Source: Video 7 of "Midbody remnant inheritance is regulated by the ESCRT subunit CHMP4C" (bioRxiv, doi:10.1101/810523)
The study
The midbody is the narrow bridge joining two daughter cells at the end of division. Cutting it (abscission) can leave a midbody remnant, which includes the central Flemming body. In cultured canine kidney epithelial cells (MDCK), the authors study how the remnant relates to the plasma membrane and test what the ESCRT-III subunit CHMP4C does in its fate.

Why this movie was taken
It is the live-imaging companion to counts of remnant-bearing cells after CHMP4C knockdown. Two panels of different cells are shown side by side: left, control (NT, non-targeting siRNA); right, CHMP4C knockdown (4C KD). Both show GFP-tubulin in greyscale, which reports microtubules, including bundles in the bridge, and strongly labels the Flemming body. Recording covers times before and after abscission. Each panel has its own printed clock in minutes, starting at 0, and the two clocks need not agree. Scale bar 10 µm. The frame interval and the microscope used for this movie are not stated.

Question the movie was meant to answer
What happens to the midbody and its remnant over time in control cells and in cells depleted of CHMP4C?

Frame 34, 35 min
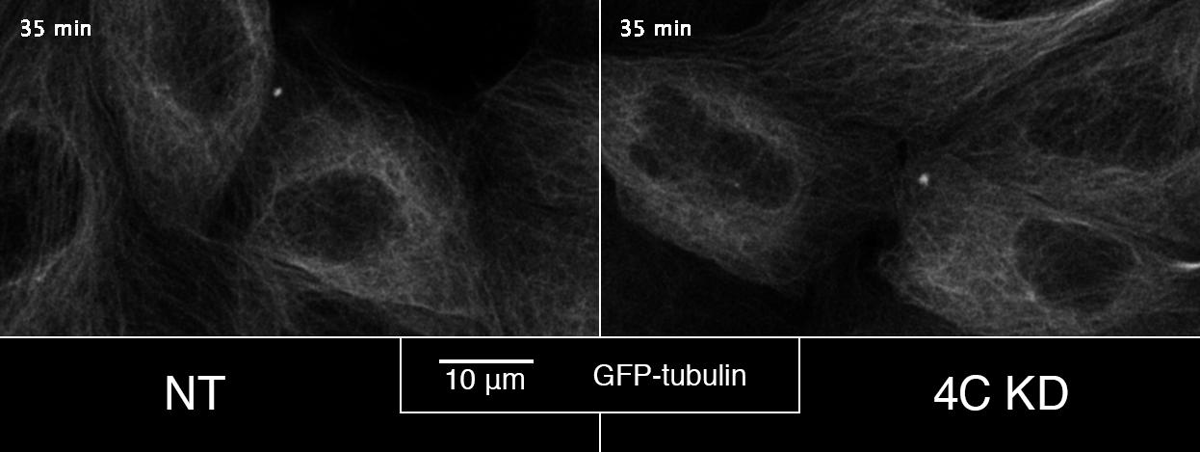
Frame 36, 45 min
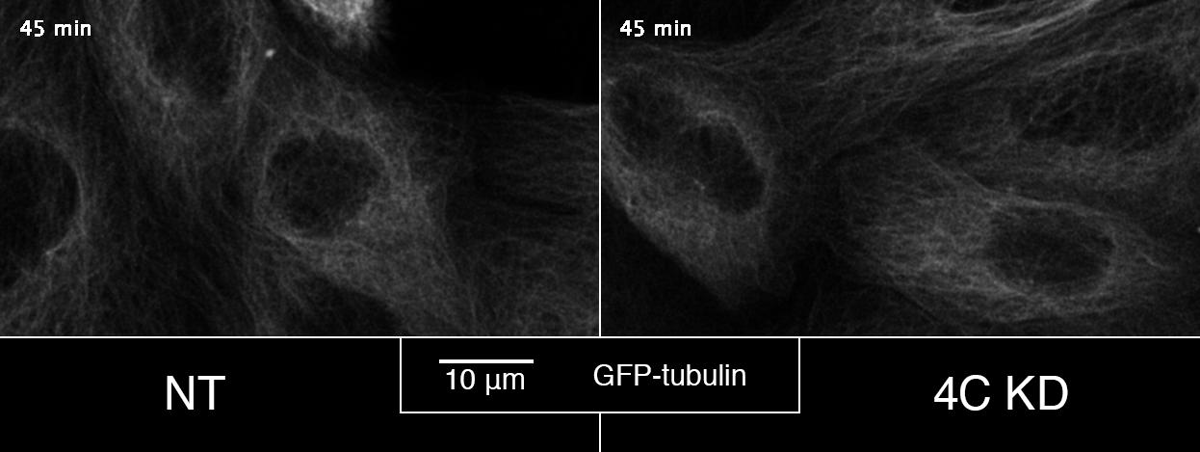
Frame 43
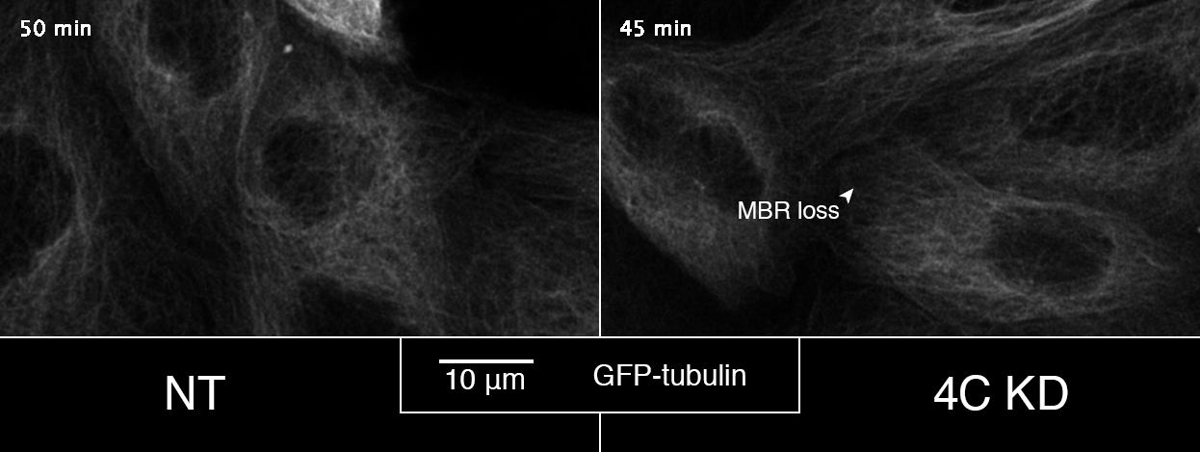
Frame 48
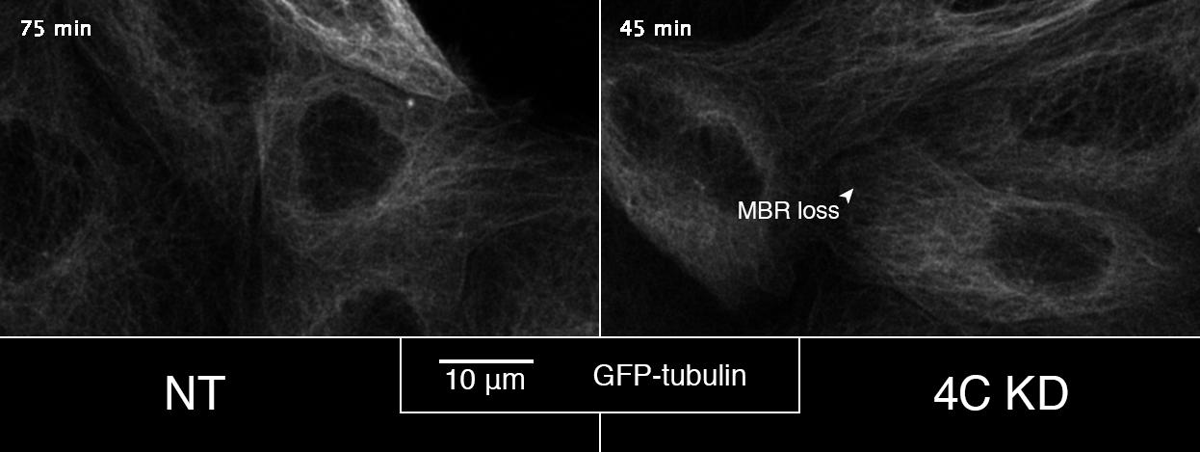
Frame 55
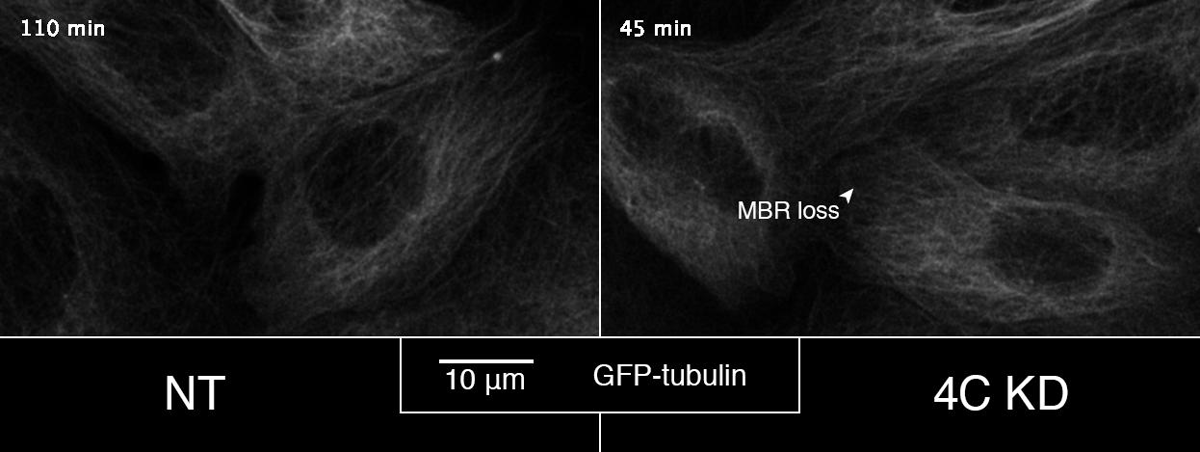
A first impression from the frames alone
The control remnant moves in bursts with a pause, and the fastest burst comes when both candidate carriers are nearly still. Seen: from 55 to 60 min the bright neighbour's tip advances several µm while the remnant moves only about 2 µm. From 60 to 75 min the remnant then covers roughly 11-12 µm (about 0.7-0.9 µm/min), while that tip and the lower daughter's nucleus each move only about 1-3 µm. It almost stops from 75 to 85 min (about 1-2 µm), then resumes at about 0.4-0.6 µm/min. This refines my earlier reading that the neighbour's advance carried it: most of that advance came before the burst. Inference: the remnant slides along the cell-cell border, by cortical or apical membrane flow, junctional contraction, or switching between bound and free states. A passive particle fixed to one cell body should not show this lag. Stage drift cannot explain motion relative to both cells.

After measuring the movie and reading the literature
Division remnant slides in a burst, then pauses
In one control kidney cell the leftover midbody swept about 12 micrometres around the nucleus in 15 minutes and then nearly stopped for 10, moving two to four times further than the two moving cells that might have carried it; what drives it was not tested.

The decisive tests cannot be run here: there is no membrane, junction or actin label, no height information, and one image per 5 min. What follows is one remnant in one control cell.

After division, a remnant inherited by one daughter sits on a surface that is itself moving. The first reader saw the remnant lurch while both cells that might carry it were nearly still. I tracked remnant, nucleus and neighbour margin.

The lurch is real. The remnant covers 11.6 µm from 60 to 75 min, 1.8 µm from 75 to 85 min, then resumes at 0.4-0.7 µm/min. The frames are distinct, distant texture hardly shifts, and steady travel with the paper's tether wobble gave burst plus pause in 0 of 5,000 simulations.

The contrast is overstated. During the burst the nucleus moves 3.1 µm and the neighbour's tip 5.0 µm, both the same way as the remnant, and all three nearly stop at 75-80 min. Yet an excess remains, 8.6 µm against the nucleus and 6.6 µm against the tip. The burst is an arc 8-9 µm from the nucleus; later travel is nearly straight outward. Rotation of the cell body in the same sense is suggested only weakly. The remnant is near the visible margin only around 70-80 min, so sliding along a junction fits a small part.

Several measurements oppose simple carriage by the host. Only 1 of 3 slow remnant steps has both carriers slow. The remnant moves 3.5 and 2.0 µm at 95-105 min beside a nearly still nucleus. The tip slows as the remnant accelerates, which favours the first reader's partial lag. Over all steps the nucleus-remnant correlation is 0.34.

I favour, at about 40%, attachment to the lower daughter's upper surface with that surface shearing over the cell body. Attachment and dorsal position are inferred from the paper's population data and the movie's labels. Being drawn by the neighbour is the main rival.

Video 3, the only other long movie opened, also shows uneven speed (1 of 1), but there the remnant accelerates 10-15 min after the daughter's nucleus moved fastest, so co-timing repeats in 0 of 1.

The paper's figures that I opened (2, 6, S1, S3) measure remnant motion over three minutes only. Travel of inherited MDCK remnants over the surface toward the cell centre is known, with propulsion open. What is left is one outward, episodic example of a known movement. Many cells imaged every 30 s with membrane and actin labels would settle its cause.

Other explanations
1. Drawn along or pushed by the neighbour's margin, possibly with delay (about 25%). For: same direction, contact-range at 70-80 min, stop together at 75-80. Against: remnant travels 6.6 µm further than the tip, begins its fast phase over 2 µm from the margin, and runs on after leaving it.
2. Junction-bound sliding, the first reader's main image (about 12%). For: path near and parallel to the margin around 65-75 min. Against: 2-6 µm from the visible margin at most times; no junction label.
3. Loosely held or free remnant switching between stuck and free (about 13%). For: moves independently of the nucleus in several steps; Figure S3F shows a released remnant travelling tens of µm. Against: that is far faster, and this track is directed and stays on the cell for 80 min after microtubule clearance.
4. Active actin or microtubule transport (about 8%). Untested; PMC6639393 shows actin patches with movement of internalised midbodies in HeLa.
5. Wobble, drift or repeated frames (about 2%). Rejected.

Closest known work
Nearest opened: PMC7873843 (passages), review from the MDCK remnant field. Same: inherited remnants start at the apical periphery and travel over the surface, coupled to polarisation and needing Rab8; it asks how the remnant is propelled. Different, left as new: one episodic, outward track (8 to 20 µm from the nucleus) within 2 h, in sparse cells, measured against two moving cells. Its primary source, Bernabé-Rubio 2016, was not available (a guessed id failed), so its tracks may already show uneven motion.
PMC6639393 (opened, passages): actin patches with cytoplasmic movement of internalised midbodies in HeLa; not a surface remnant.
PMC6983721 (opened, passages): midbodies migrate to the apical midline in C. elegans epithelia, mechanism open; embryo.
PMC8361273 (abstract only): imaging protocol for MDCK remnants.

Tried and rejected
My own first reading, that the host's movement starts and stops the remnant, is withdrawn: only 1 of 3 slow steps has both carriers slow, and Video 3 goes against it. Local texture matching near the remnant: best and second peaks nearly equal, uninformative. First nuclear outline leaked into dark cytoplasm at 55-60 min and fixed-threshold tip failed after 80 min; replaced. Tip lag correlation 0.95 at two frames rests on 5 points; discarded. Knockdown tracking first locked onto the panel border, redone locally and lost from about 40 min. Right nucleus in Video 3 leaves the field (score 0.34-0.65 after 100 min), so no carrier subtraction there.

